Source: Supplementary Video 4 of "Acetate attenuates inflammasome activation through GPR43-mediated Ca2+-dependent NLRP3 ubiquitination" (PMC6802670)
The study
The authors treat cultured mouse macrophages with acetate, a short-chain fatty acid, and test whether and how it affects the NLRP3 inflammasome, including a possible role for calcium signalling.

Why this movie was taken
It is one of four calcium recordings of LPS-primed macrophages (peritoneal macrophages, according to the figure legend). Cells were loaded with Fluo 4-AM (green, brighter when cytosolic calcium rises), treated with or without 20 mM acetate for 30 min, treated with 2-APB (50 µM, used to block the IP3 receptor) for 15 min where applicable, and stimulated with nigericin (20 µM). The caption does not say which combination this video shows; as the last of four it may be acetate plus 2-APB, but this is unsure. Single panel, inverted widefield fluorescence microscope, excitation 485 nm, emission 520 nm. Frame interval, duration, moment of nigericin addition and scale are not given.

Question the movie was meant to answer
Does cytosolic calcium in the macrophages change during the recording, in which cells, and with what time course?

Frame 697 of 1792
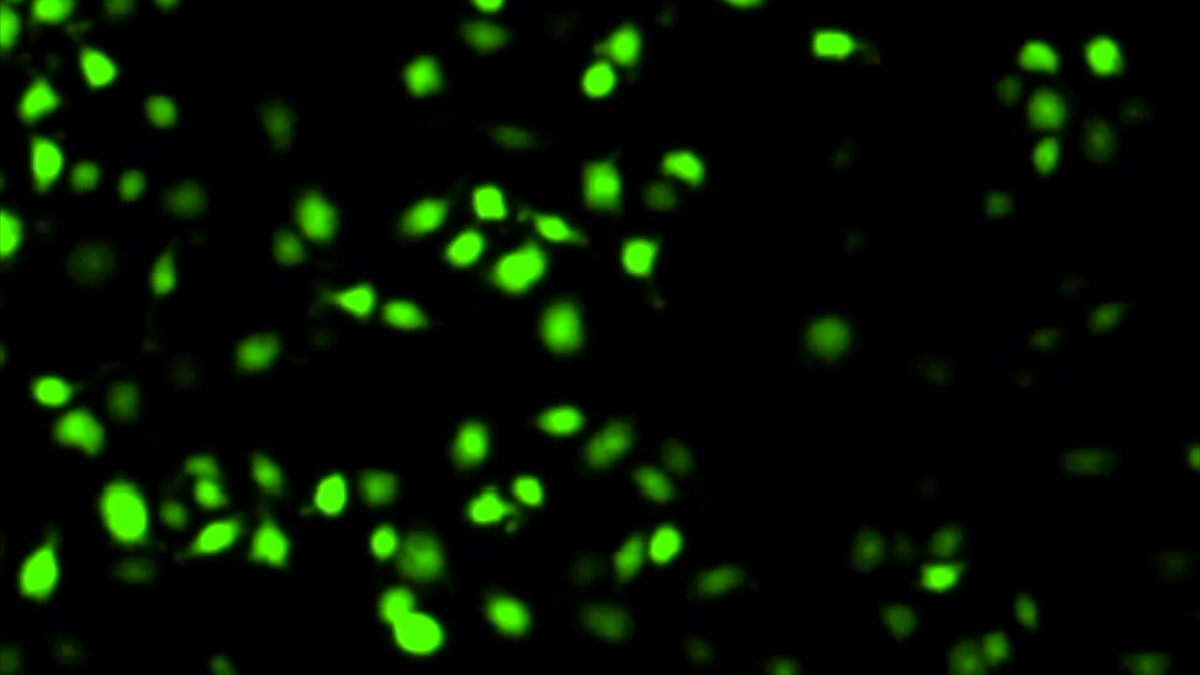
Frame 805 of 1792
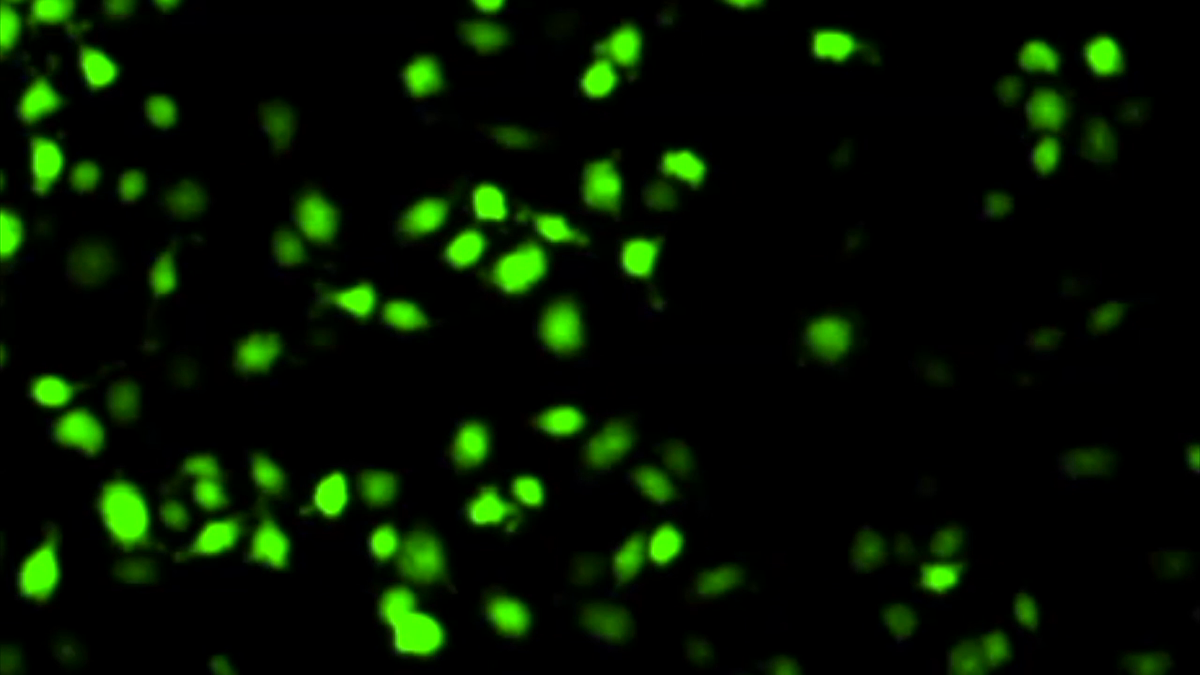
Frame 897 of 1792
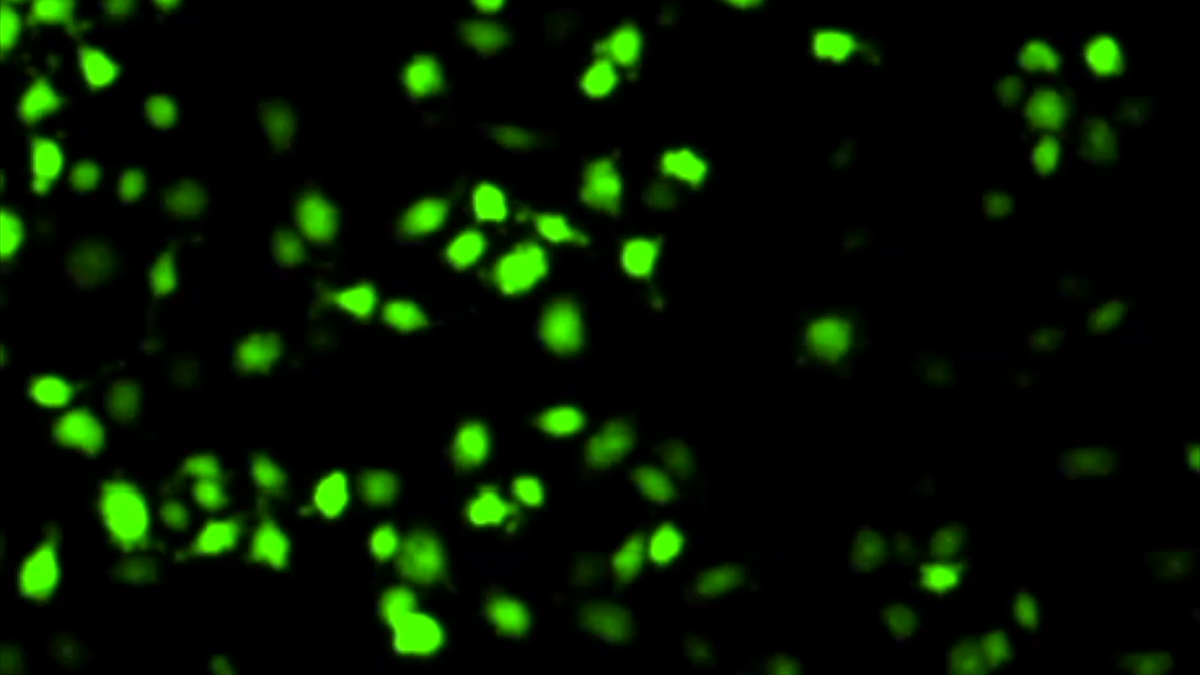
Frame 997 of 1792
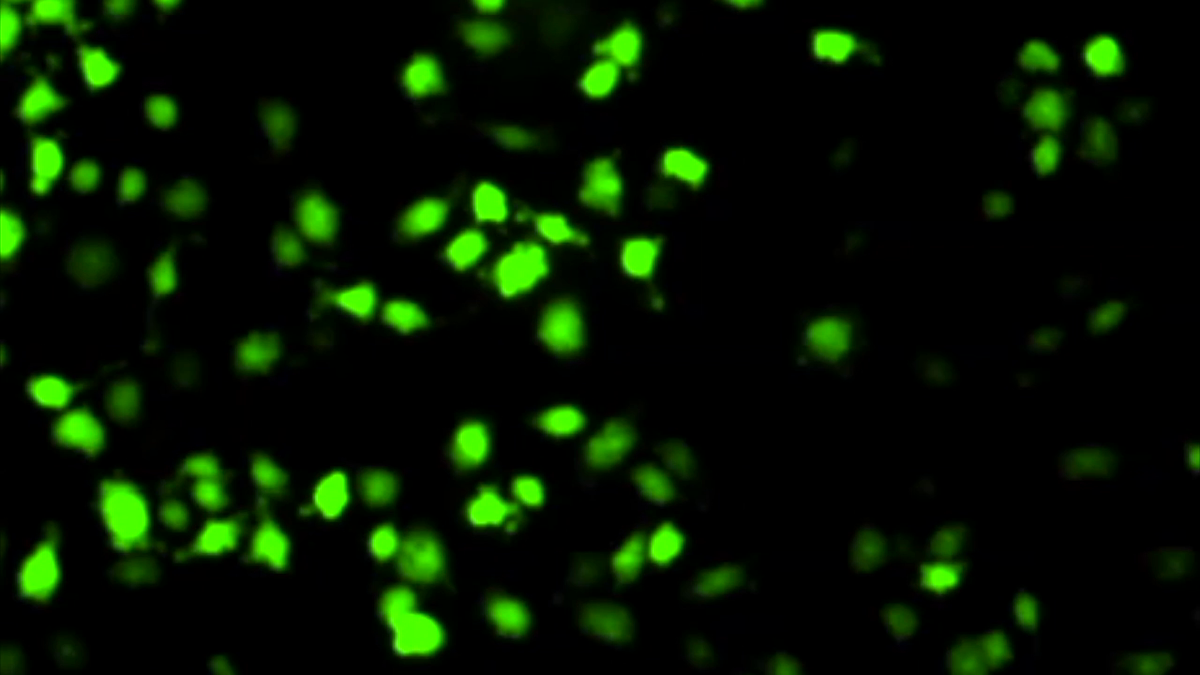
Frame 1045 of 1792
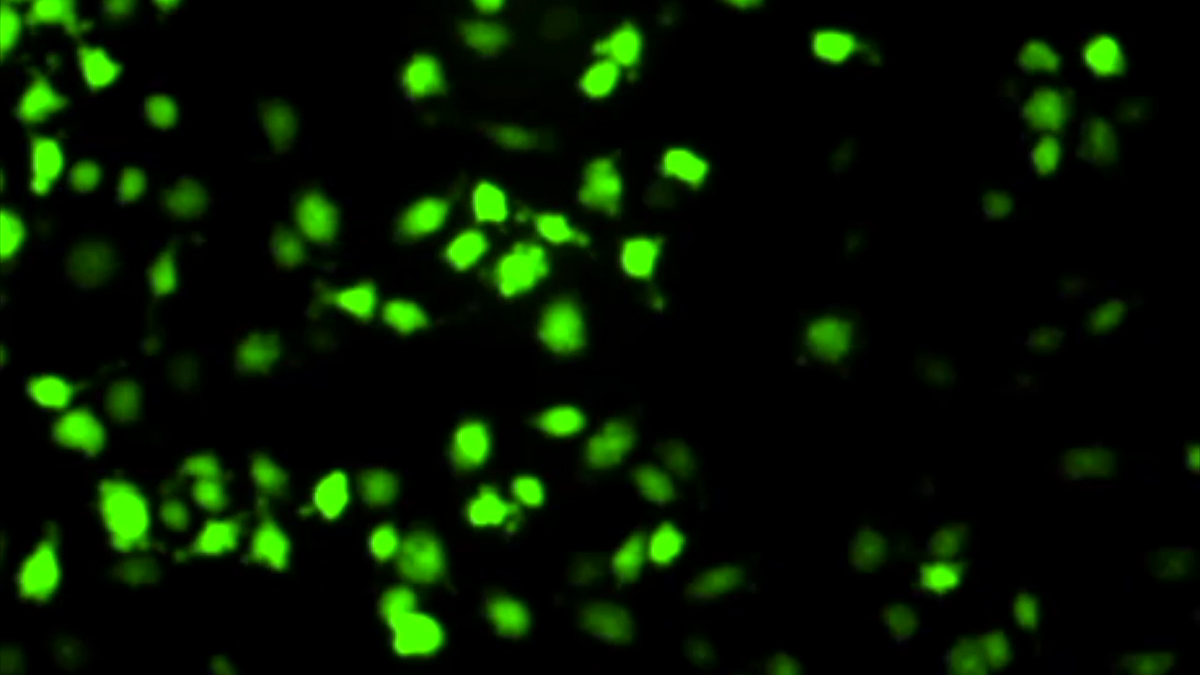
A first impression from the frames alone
Second rise and blebbing come before slow signal loss. Seen: the lobed cell is smooth and saturated, becomes knobby from about 760 to 805, widens and reaches its brightest near 997, then loses signal steadily; the kymograph shows its bright band flaring just before it fades. The isolated cell also rises late and then fades. The lobed cell sinks below its pre-nigericin level, which calcium clearance alone would not be expected to give. Inference: calcium enters through an opening membrane first, and dye leaves later. Saturation hides the size of the second rise, and spreading could account for part of the widening.

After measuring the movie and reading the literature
Calcium signal surges, then some macrophages lose signal
In one film, 10 of 11 macrophages that go dark after the toxin nigericin first brighten again above their plateau, as calcium entry before cell rupture would give, but 59 of 70 cells that stay bright also brighten, so the late rise alone does not predict which cells are lost.

Nigericin raises calcium in primed macrophages and later kills many of them. The first reader saw one lobed cell brighten again, bleb and go dark, and proposed that calcium enters before dye leaves.

What this needs and lacks: a membrane-permeability dye, unsaturated ratiometric calcium and gasdermin D-deficient cells. None is in these files. The one refuting condition that can be tested, a second rise equally common in cells that stay intact, is met by the plain counts: 10 of 11 fading cells rise above 1.15 times their plateau, but so do 59 of 70 lasting cells. A stricter test in unsaturated cells gives 4 of 6 against 18 of 32. Comparing each fading cell with lasting cells in the same frames is kinder: 5 of 11 rise faster than 90% of them, mean percentile 0.77, p = 0.0006, but 4 of 11 are unremarkable, and the window ends at the fader's own peak, which favours them. Lasting cells may also lyse after filming stops.

The observation itself stands. The lobed cell creeps from 145 (frame 601) to 157 (850), steps to 181 (997) and falls to 14, below its starting 38; saturation hides part of the step. The isolated cell is cleaner: unsaturated, flat near 75, up about 50% by 898, then back to its starting level. Its brightest pixel and summed signal rise while its width hardly changes. Blebs are faint at 760-805 and plain by 898-997, by eye. One neighbour rises and blebs yet is brightest at the end.

Dye loss is likely for the lobed cell: it ends at 0.37 of baseline, and a haze around it peaks after the cell does and falls with distance. The haze is not specific, though: it lags in 6 of 11 faders and beside 26 of 70 lasting cells. Bleaching cannot explain the fade, since 70 of 87 cells keep most of their signal. That the second rise is calcium crossing an opening membrane is untested.

In the other three movies 25/52, 71/86 and 79/83 cells end below baseline, but only 3/31, 2/72 and 1/82 faders show a separate second rise. Each condition is one field.

The source paper plots this shape without discussing it in the passages read (Fig. 4F). Supplementary Figs 1, 2 and 4 show other experiments. The order is published: Fluo4 rises minutes before propidium iodide enters macrophages, and cytosolic proteins leave minutes after permeabilisation. The result is real but ordinary; late Fluo-4 falls here should not be read simply as calcium recovery.

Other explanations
(1) The late rise is a general slow response of the field (continuing nigericin effect, 2-APB action, dye chemistry) that merely precedes death in a few cells: about 35%. For: 59/70 lasting cells rise, null unaligned tests. Against: 5/11 faders rise faster than 90% of lasting cells at the same time.
(2) Calcium clearance without dye loss: about 10% for the lobed cell (ends at 0.37 of baseline); open for the isolated cell, which only reaches baseline and has at most a marginal haze (gain 2.1 units, peak at 964 vs cell peak 895; not seen as a plume).
(3) Spreading or refocusing: <10% as main cause for the isolated cell; cannot be excluded as part of the saturated lobed cell's widening.
(4) Bleaching or display change: <5% as the cause of the fade; 70 of 87 cells keep >=70% of maximum in the same frames.
(5) Saturation or neighbour bleed making the hump: <5% for the isolated cell; saturation hides rather than makes the lobed hump.
(6) Apoptotic blebbing with secondary lysis, or non-gasdermin lysis: not separable here.

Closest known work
Nearest: PMC6294780 (opened). Mouse bone-marrow macrophages loaded with Fluo4: Fluo4 rises about 12-15 min (LeTx, n = 24) or 6-9 min (FlaTox, n = 23) before propidium iodide entry; blebs accompany rupture; the early influx after LPS transfection is absent without GSDMD. Same: dye, cell type in general, order calcium then permeabilisation. Differs: no nigericin or 2-APB, has the uptake marker missing here; a plateau followed by a second rise is not described in the passages read. 
PMC5682879 (opened): cytosolic GFP/tdTomato is lost from 4-5 min after Sytox Blue entry in single macrophages; no calcium dye in the passages read. 
PMC13345548 (opened): nigericin, GSDMD pores, calcium and calpain/ALIX leading to terminal damage; PI uptake and blots in the passages read. 
Source paper PMC6802670 (opened): plots the shape in Fig. 4F. 
Left as new: only the plateau-then-second-rise shape at single-cell level under 2-APB, already drawn but not discussed in Fig. 4F.

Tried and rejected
Late rise as a marker of cells that will fade: rejected unaligned; partly rescued by time-matched alignment, which is biased towards faders. Haze as proof of leak from one cell: rejected as specific, 6/11 faders but 26/70 lasting cells. Contour solidity for bleb onset: insensitive while saturated; onset is by eye, and blebs were not counted over the field. A fourth traced cell ('tri') used a wrong centre and is discarded. The first trace look-up used wrong coordinates and is discarded. The isolated-cell crop was set too low; traces use the right position. The first multi-movie script stopped after two movies and was rerun. Which cell Fig. 4F shows: not resolved.

